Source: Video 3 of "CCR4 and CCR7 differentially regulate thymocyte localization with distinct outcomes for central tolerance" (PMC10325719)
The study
The authors ask how developing mouse T cells (thymocytes) move between the cortex and medulla of the thymus after positive selection, and what the chemokine receptors CCR4 and CCR7 do in this. They overlay dye-labelled thymocytes on live thymic slices and image them by two-photon microscopy.

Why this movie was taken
It is the 1.5 h time point of a synchronized positive selection assay with MHC-I-restricted cells; a companion movie shows 12 h. The added cells are OT-I Rag2-/- thymocytes that developed in non-selecting B2m-/- bone marrow chimera hosts, labelled with CellTracker Red CMTPX (red). The slice is from a pCX-EGFP mouse, which expresses EGFP ubiquitously (green) and can positively select the cells. Single panel; Medulla and Cortex are labelled and a drawn surface marks the medulla. Maximum intensity projections through 40 µm, one every 15 s for about 15 min; the clock counts from the start of imaging. Scale bar 50 µm.

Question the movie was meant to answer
Where are the added thymocytes relative to the cortex and medulla 1.5 h after addition, and how do they move?

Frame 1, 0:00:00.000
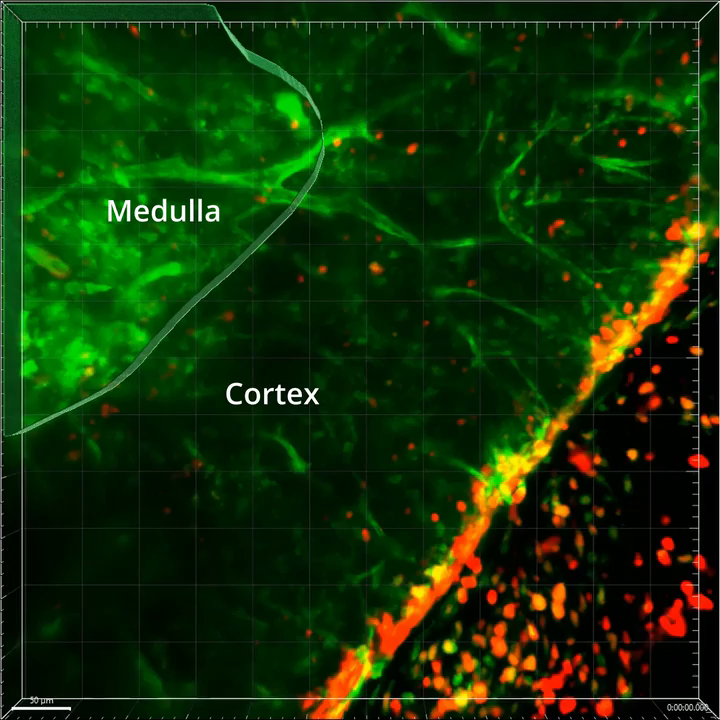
This is a live slice of mouse thymus, where the cortex and medulla handle successive steps of T cell education. Cortical epithelial cells display self-peptide on MHC; double-positive thymocytes whose receptors bind it weakly survive (positive selection), and then move to the medulla, where self-reactive cells are removed. From other work, chemokine receptors induced after selection help guide this move, with CCR4 rising early and CCR7 on more mature cells [PMC4528182]. The added OT-I thymocytes matured without MHC-I, so they were held before selection; the slice's MHC-I now lets them all start nearly together. At 1.5 h, the movie tests whether they have begun to change location or motility.

The CMTPX-labelled thymocytes that have entered tissue are scattered singly through both regions. The cortex holds roughly 70% of them, but about three times as much cortex as medulla is in view, so per area the two are similarly populated. The brighter EGFP of the medulla hides faint cells, and some cells could lie above or below it in this 40 µm projection. Many more crowd the outer edge of the cortex, probably the capsule, or lie beyond it, and are probably cells that never entered. EGFP marks all host cells, so the brighter medulla and the branching, probably vascular or stromal, strands reflect tissue architecture rather than a specific cell type. One frame cannot show movement, so motility and direction remain open.

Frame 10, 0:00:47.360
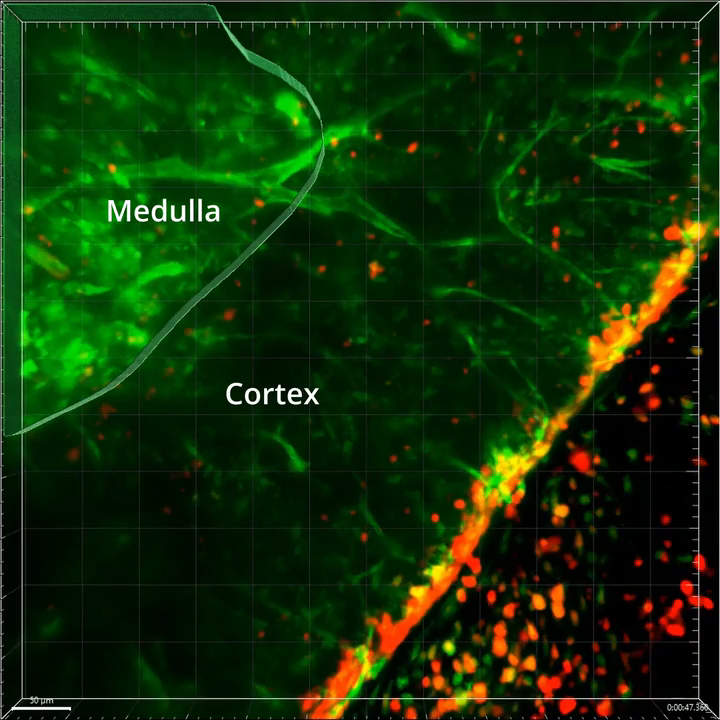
Over these 47 seconds most OT-I thymocytes in the cortex show little net travel: the typical cell followed shifts only 1-2 µm, well under a cell diameter. A bright one deeper in the cortex stays in place, and so do several near the medullary border. A few do crawl. One cell of a touching pair in the outer cortex moves about 14 µm, and a faint cell just outside the medullary border moves about 10 µm closer to it. Double-positive thymocytes before selection are known to crawl more slowly than selected ones, about 6-8 against 12-16 µm/min [PMC4528182], and strong TCR engagement with peptide-MHC can slow or stop them. Either could explain the slow majority, and the movie does not report TCR signalling.

A few labelled cells become visible inside the medullary outline without a traceable path from the cortex, so they probably moved up or down into the imaged volume, or brightened; they are not evidence of border crossing. Outside the tissue, cells fade or shift without crawling on stroma, probably because they are loose. The interval is too short to judge direction, but no concerted movement toward the medulla is apparent.

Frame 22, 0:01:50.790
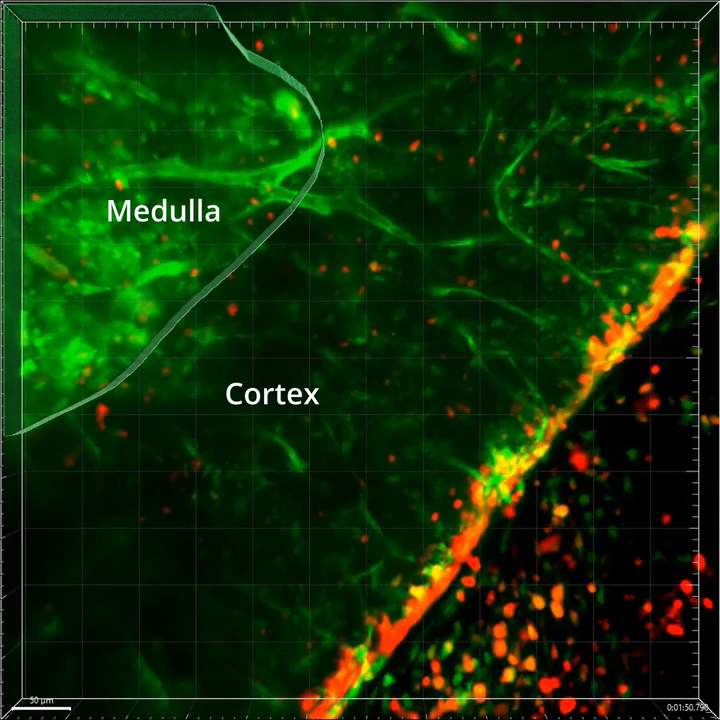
The OT-I thymocytes are moving individually rather than streaming toward the medulla, and over this minute the cortical population stays largely in place, with a typical net shift of about 2 µm. Many cells remain within about a cell diameter of their earlier positions, including those beside the branching strand at the medullary border and several near the capsule. The touching pair in the outer cortex has come slightly apart and both cells crawl about 11 µm, keeping a similar distance. The EGFP-positive stroma slides by less than a micrometre, so slice drift does not explain these differences.

The fastest cells are on the medullary side: two each cover about 16 µm, roughly 15 µm/min, one of them along and away from a stromal strand. This shows that active crawling is possible here, but two cells do not establish a medullary speed difference.

The faint cell outside the medullary border continues toward it and now lies only a few micrometres from the outline. Other labelled cells become visible inside the outline and at its edge without continuous paths, so for them movement in depth remains likelier than entry from the cortex. Weak directional guidance, or slowing by TCR engagement, could both produce this pattern. Cells massed at the capsule show no clear wave of entry.

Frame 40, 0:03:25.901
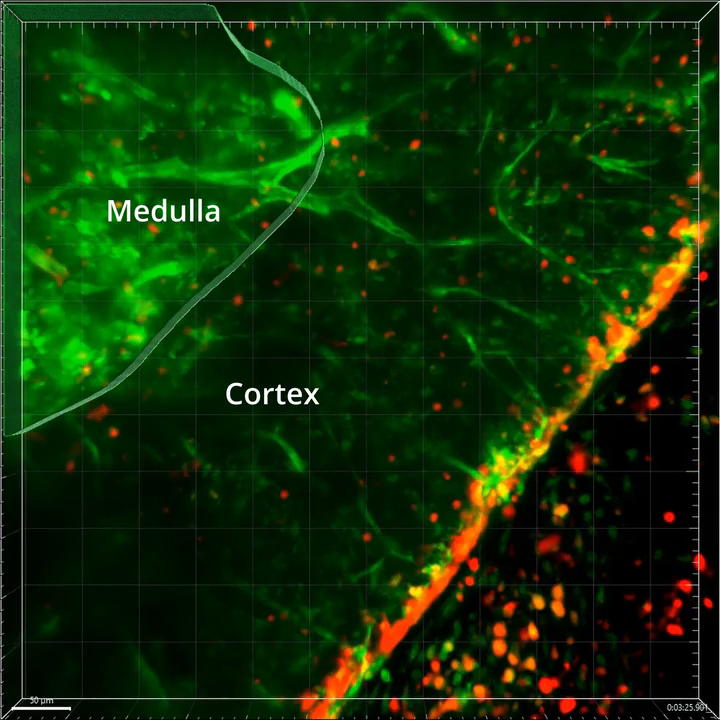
An OT-I thymocyte now crosses from cortex into medulla. The cell that had been closing on the border passes beneath the drawn outline at about 2:07, dims there, comes back into view inside it, and by 3:26 lies more than 20 µm deep in the medulla. Its path is nearly straight, and over the approach and crossing it averages roughly 14 µm/min, in the range reported for positively selected thymocytes (12-16 µm/min) rather than unselected ones [PMC4528182]. Its maturation state is not reported here. One cell shows that entry is possible by this time, not that it is guided; it could also be passing above or below the true boundary in this projection.

Medullary cells are the more active group in this interval. About a third of those followed travel more than 10 µm, against roughly one in eight in the cortex, and the fastest covers 23 µm. Cortical cells can also crawl: in the outer cortical pair, one travels about 19 µm, roughly 12 µm/min and mostly parallel to the capsule, while its neighbour almost stops. That contrast probably reflects different motility states, perhaps unequal TCR engagement.

Most other cells beside the medullary border shift by less than a cell diameter, and most of the capsular mass stays put. No collective bias toward the medulla is evident.

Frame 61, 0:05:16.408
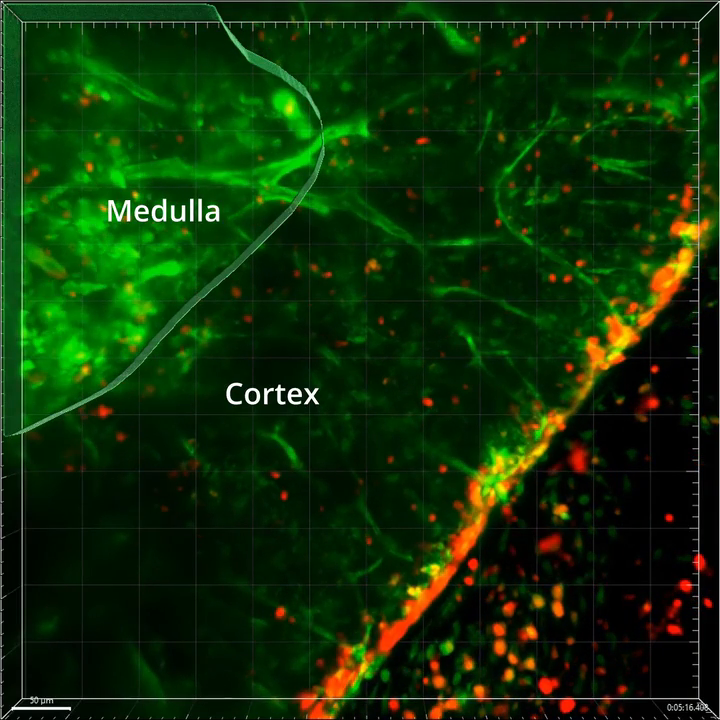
The OT-I thymocytes are exploring the cortex individually, with fast movement in every direction. The fastest cortical cell covers about 26 µm in 110 seconds, roughly 14 µm/min, on a course that brings it closer to the medulla. In the outer cortex, another crawls about 15 µm toward the capsule, roughly 8 µm/min, and closes on a neighbour that barely moves. A third cell beside them shifts about 9 µm, mostly along the capsule. The slow cell may be held by a peptide-MHC contact, but stroma or crowding could also hold it.

A thymocyte at the inner face of the capsule moves back to join the labelled mass, so lying just inside the capsule need not mean committed entry. A mid-cortical cell drifts about 9 µm the other way. Runs toward and away from the medulla are about equal in number, which suggests a largely random search, as proposed for pre-selection thymocytes, though weak guidance could be hidden in so few paths.

The cell that crossed into the medulla keeps crawling, to about 40 µm inside, before it dims. Two other labelled cells become visible just outside the border, probably from another depth. No further crossing can be traced.

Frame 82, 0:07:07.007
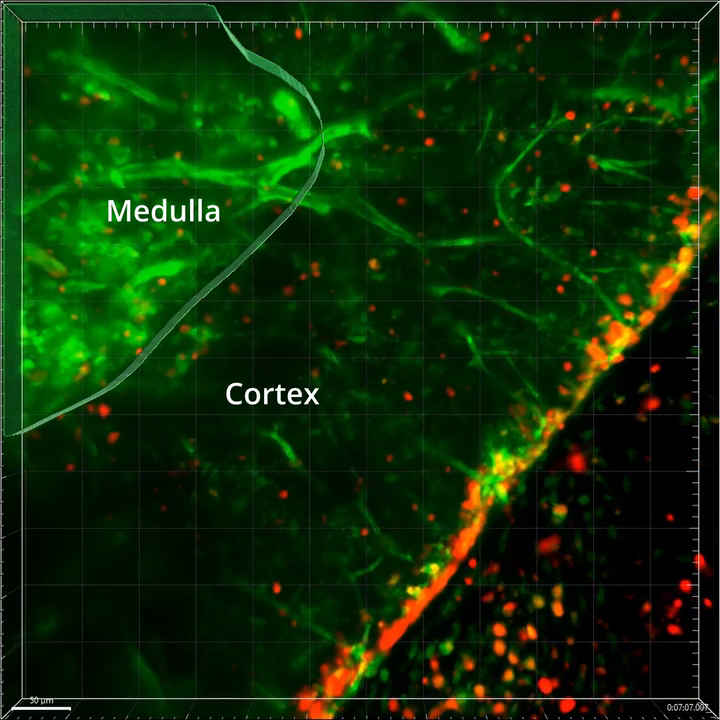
Long runs toward the medulla now predominate among the OT-I thymocytes that move, although most cells still stay near where they were. Of about a hundred cortical cells followed, eleven run more than 10 µm inward and three outward once the slight slide of the tissue is removed. The fastest covers about 32 µm almost straight inward, roughly 17 µm/min. The mid-cortical cell that was already drifting inward keeps its heading and covers about 18 µm, roughly 10 µm/min. Another, well inside the capsule farther along the cortex, travels about 23 µm, partly inward. The quickest are faster than the 6-8 µm/min reported before positive selection [PMC4528182], so some cells may already have changed motility state. This could be early chemokine guidance, but persistent random walks could produce a short run of agreement in one slice.

Other thymocytes do not follow a shared cue. In the outer cortex, one moves about 15 µm along the capsule while a nearby cell shifts about 10 µm toward it, after staying almost still at first. That start from near-rest suggests that individual cells pause and resume, perhaps as peptide-MHC contacts form and release.

Several cells near the medullary border barely move. New labelled cells in the medulla have no traceable cortical path, and most of the capsular mass stays put.

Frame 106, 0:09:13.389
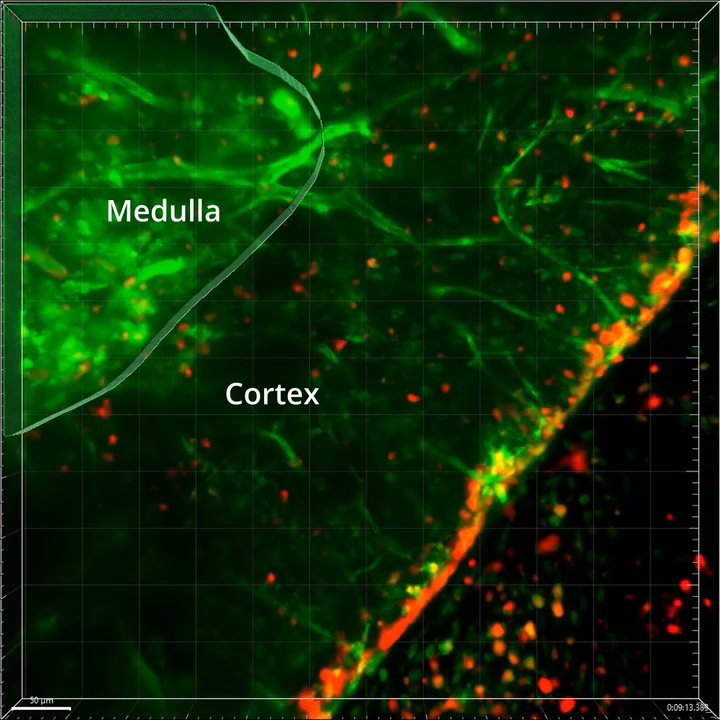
Inward runs continue in a minority of OT-I thymocytes while most of the population alternates between pausing and short crawls. The cell that made the fastest inward run keeps its heading, dims briefly, and gains about 30 µm more toward the medulla. The one well inside the capsule also carries on, covering 32 µm at about 15 µm/min. Among cortical cells that travel more than 10 µm, thirteen go inward and two outward, with tissue slide removed. Such persistence over four minutes or so suggests a responsive subset, or a different motility state, more than a uniform random walk. The typical cell nevertheless shifts only about 2 µm, and no receptor or gradient is reported.

In the outer cortex, two neighbouring cells start almost touching. One then stays put, while the other rests briefly before crawling about 17 µm away, partly toward the capsule. The separation fits the end of a contact or local hold, though nothing here shows they were bound to each other or to the same stromal cell.

Two other cells, one at each side of the medullary lobe, have moved to within about 20 µm of the border. More thymocytes become visible in the cortex and medulla alike; these probably moved in depth. No cell visibly crosses the border, and most of the capsular mass stays put.

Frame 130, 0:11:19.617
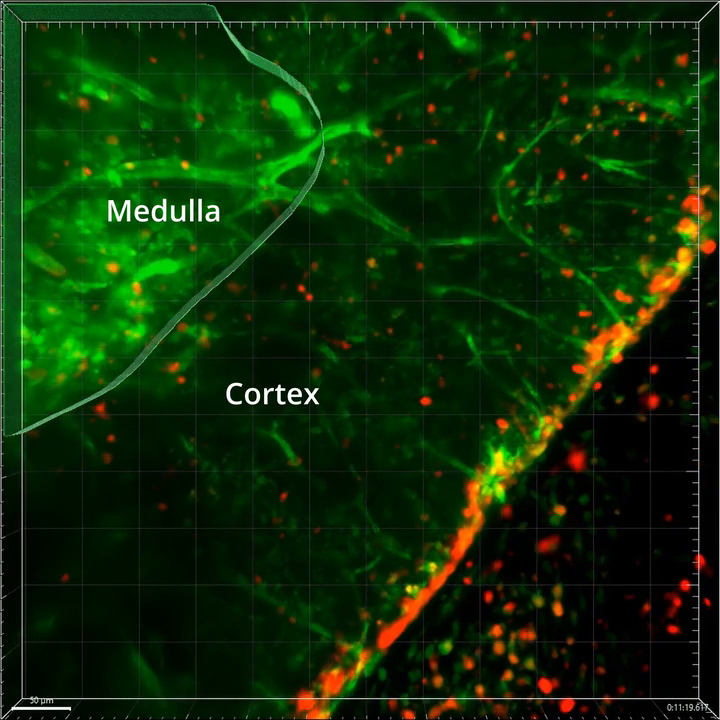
Two OT-I thymocytes reach the medullary border while the rest of the cortex returns to mixed movement. One starts about 18 µm outside, advances steadily, and fades as it passes beneath the drawn outline near 11:20. Another, on the opposite side of the medullary lobe, crawls from about 19 µm outside to the outline and disappears there. Either could be entering, or moving in depth at the border. The long inward runner continues another 25 µm before fading; since 5:16 it has gone from about 150 to 65 µm from the medulla.

Other runs head the opposite way. One outer cortical cell speeds up after a slow start and ends about 21 µm nearer the capsule, roughly 10 µm/min, and another moves about 20 µm outward at a similar speed, while a neighbour barely moves. Inward and outward runs are now about equal in number. The earlier inward predominance was therefore brief, as expected if only some cells respond, or if it was chance. Cortical chemokines acting on CXCR4 or CCR9 could hold the others; neither is tested here. The late acceleration may follow release from a peptide-MHC or stromal contact.

Elsewhere around the border, some cells fade and others become visible, including one against a medullary strand, probably through movement in depth.

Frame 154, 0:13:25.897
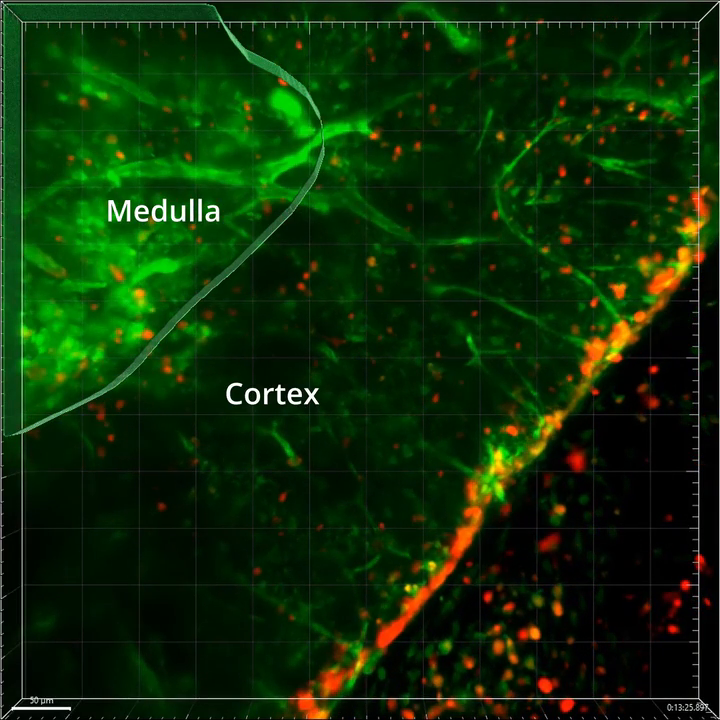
A second OT-I thymocyte has now probably entered the medulla. The cell that faded beneath the outline comes back into view just inside it at about 11:36, brightens, and by 13:26 lies roughly 9 µm in, among other labelled cells. Its net inward speed since the approach began is about 6 µm/min, slower than the earlier crossing. The cell lost at the other side of the lobe may have followed: a labelled cell appears on the medullary edge of the outline at about 12:07 and stays. The gap there is nearly 20 µm and four time points, so its identity is uncertain.

There is still no collective turn toward the medulla, and the longest cortical runs go outward, one of about 27 µm and one of about 19 µm toward the capsule. Several medullary cells crawl actively, the fastest about 29 µm. Near the capsule, a labelled body stays in place but changes from an elongated to a three-lobed outline. That is more probably a few touching cells than one cell remodelling its actin.

At the capsule's outer face, a labelled cell closes about 10 µm onto the tissue, then holds still. That could be adhesion or drift and settling; it does not penetrate. The tracked paths thus favour local cortical search with occasional entry at 1.5 h.

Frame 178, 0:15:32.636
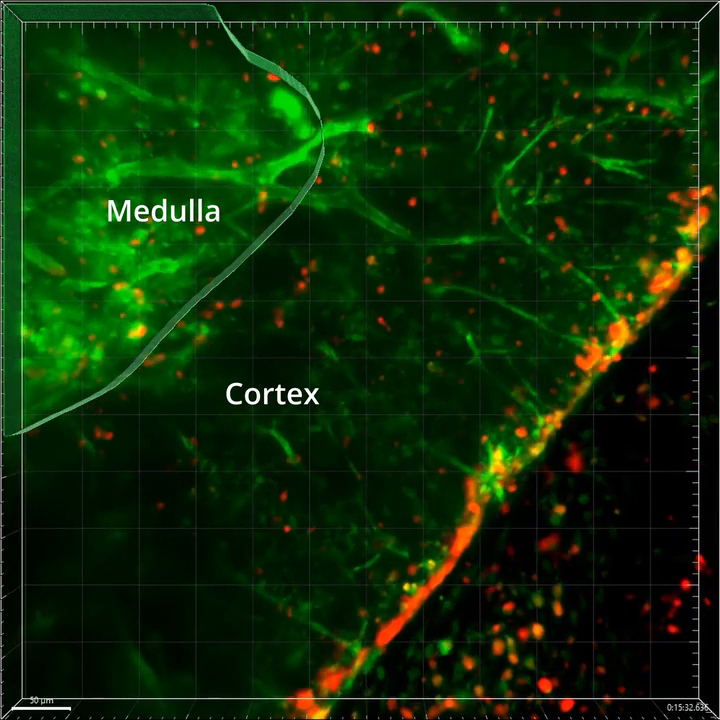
The OT-I thymocytes end the movie mostly searching locally, with a few newly inside the medulla. The cell that came in beneath the outline moves deeper, to about 14 µm inside, against other labelled cells. The one on the outline's medullary edge shifts about 10 µm along it and does not go in farther. Just outside the border, one cell of a small group advances about 18 µm and ends close to the outline, while other medullary cells crawl about 25 µm.

Near the capsule, the small cluster breaks up into separate bodies. One moves roughly 12 µm away from the capsule, about half of it in the first minute, while its neighbours stay closer to the starting point. This fits loosely touching cells parting, perhaps after a shared stromal hold. In the outer cortex, runs go both ways and no direction dominates.

More cells are visible on both sides of the border than at the start, and they increase by similar proportions in cortex and medulla. That points to arrival from the slice surface or another depth more than to a shift from cortex to medulla.

At 1.5 h, then, the cells are stop-and-go and unsynchronized, with occasional entry. This suggests that any medullary guidance still acts on a minority, though the movie does not test CCR4 or CCR7.

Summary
Positive selection occurs when cortical cells present self-peptide on MHC to double-positive thymocytes; selected cells later acquire chemokine responses that favour medullary entry. Here, OT-I thymocytes deprived of MHC-I during development meet it in the slice. At 0:00, those within tissue are scattered through cortex and medulla at similar numbers per area, so the larger imaged cortex holds most of them, and many more are massed at the capsule.

Over 15.5 minutes they move individually. The typical cortical cell makes little headway, about 2-3 µm/min over 47 s steps, while a minority runs at roughly 10-17 µm/min. One cell crosses from cortex into medulla at about 2:07 and continues to about 40 µm inside. From 5:16 to 9:13 long runs go mainly inward, one cell gaining about 85 µm by 10:30; before and after, directions are mixed. A second cell probably crosses at about 11:30, and a third possibly by 12:07. This fits local search with pauses plus occasional entry, although TCR signalling and chemokine responses were not measured.

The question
The movie answers this partly. By number, most thymocytes within tissue lie in the cortex throughout, about 70%. Per area, the medulla is populated at least as densely, and its share stays close to 28-29% even though more cells become visible in both regions by 15:33. The capsular mass should not be counted as entered cells.

Movement is stop-and-go and unsynchronized. Entry at 1.5 h is possible but rare among the paths that could be followed, and no medulla-to-cortex crossing was found. Cells dim beneath the drawn outline, and projection through 40 µm hides depth, so the crossings are strong to moderate evidence rather than proof. Averaged over the movie and with tissue slide removed, the inward bias is weak and not clearly different from none. One slice without receptor-deficient cells cannot show the roles of CCR4 and CCR7.

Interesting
1. Two cells can be followed across the border inward, a third less surely, and none outward. At the same time detectable cells increase by about 1.6-1.8-fold in cortex and medulla alike, so the rise in the medulla itself is better explained by arrival from the slice surface or another depth. Confidence in the first crossing is high, in the second moderate, in guidance low. Test with three-dimensional tracking and counts normalized to volume, comparing wild-type, CCR4- and CCR7-deficient cells.

2. A body in the mid-cortex, with both CMTPX and EGFP signal, moves little more than the tissue around it from 0:00 to 15:33. It might be a host phagocyte holding a labelled thymocyte, but a paused cell overlapping stroma or autofluorescence is also possible. Confidence in its immobility is high, in engulfment low. Test with macrophage and apoptosis markers, and an unlabelled-cell control.

3. Neighbouring thymocytes differ sharply in motility, some start or stop abruptly, and between 5:16 and 9:13 the runners mostly head inward (24 runs over 10 µm inward against 5 outward, some cells counted in both intervals). Unequal TCR engagement, or early chemokine responses in some cells, could explain this. Speeds of 12-16 µm/min are reported after positive selection and 6-8 before it [PMC4528182], so runners may be further along. Confidence in the behaviour is moderate to high, in the cause low. Test with a calcium reporter, and with B2m-/- slices.

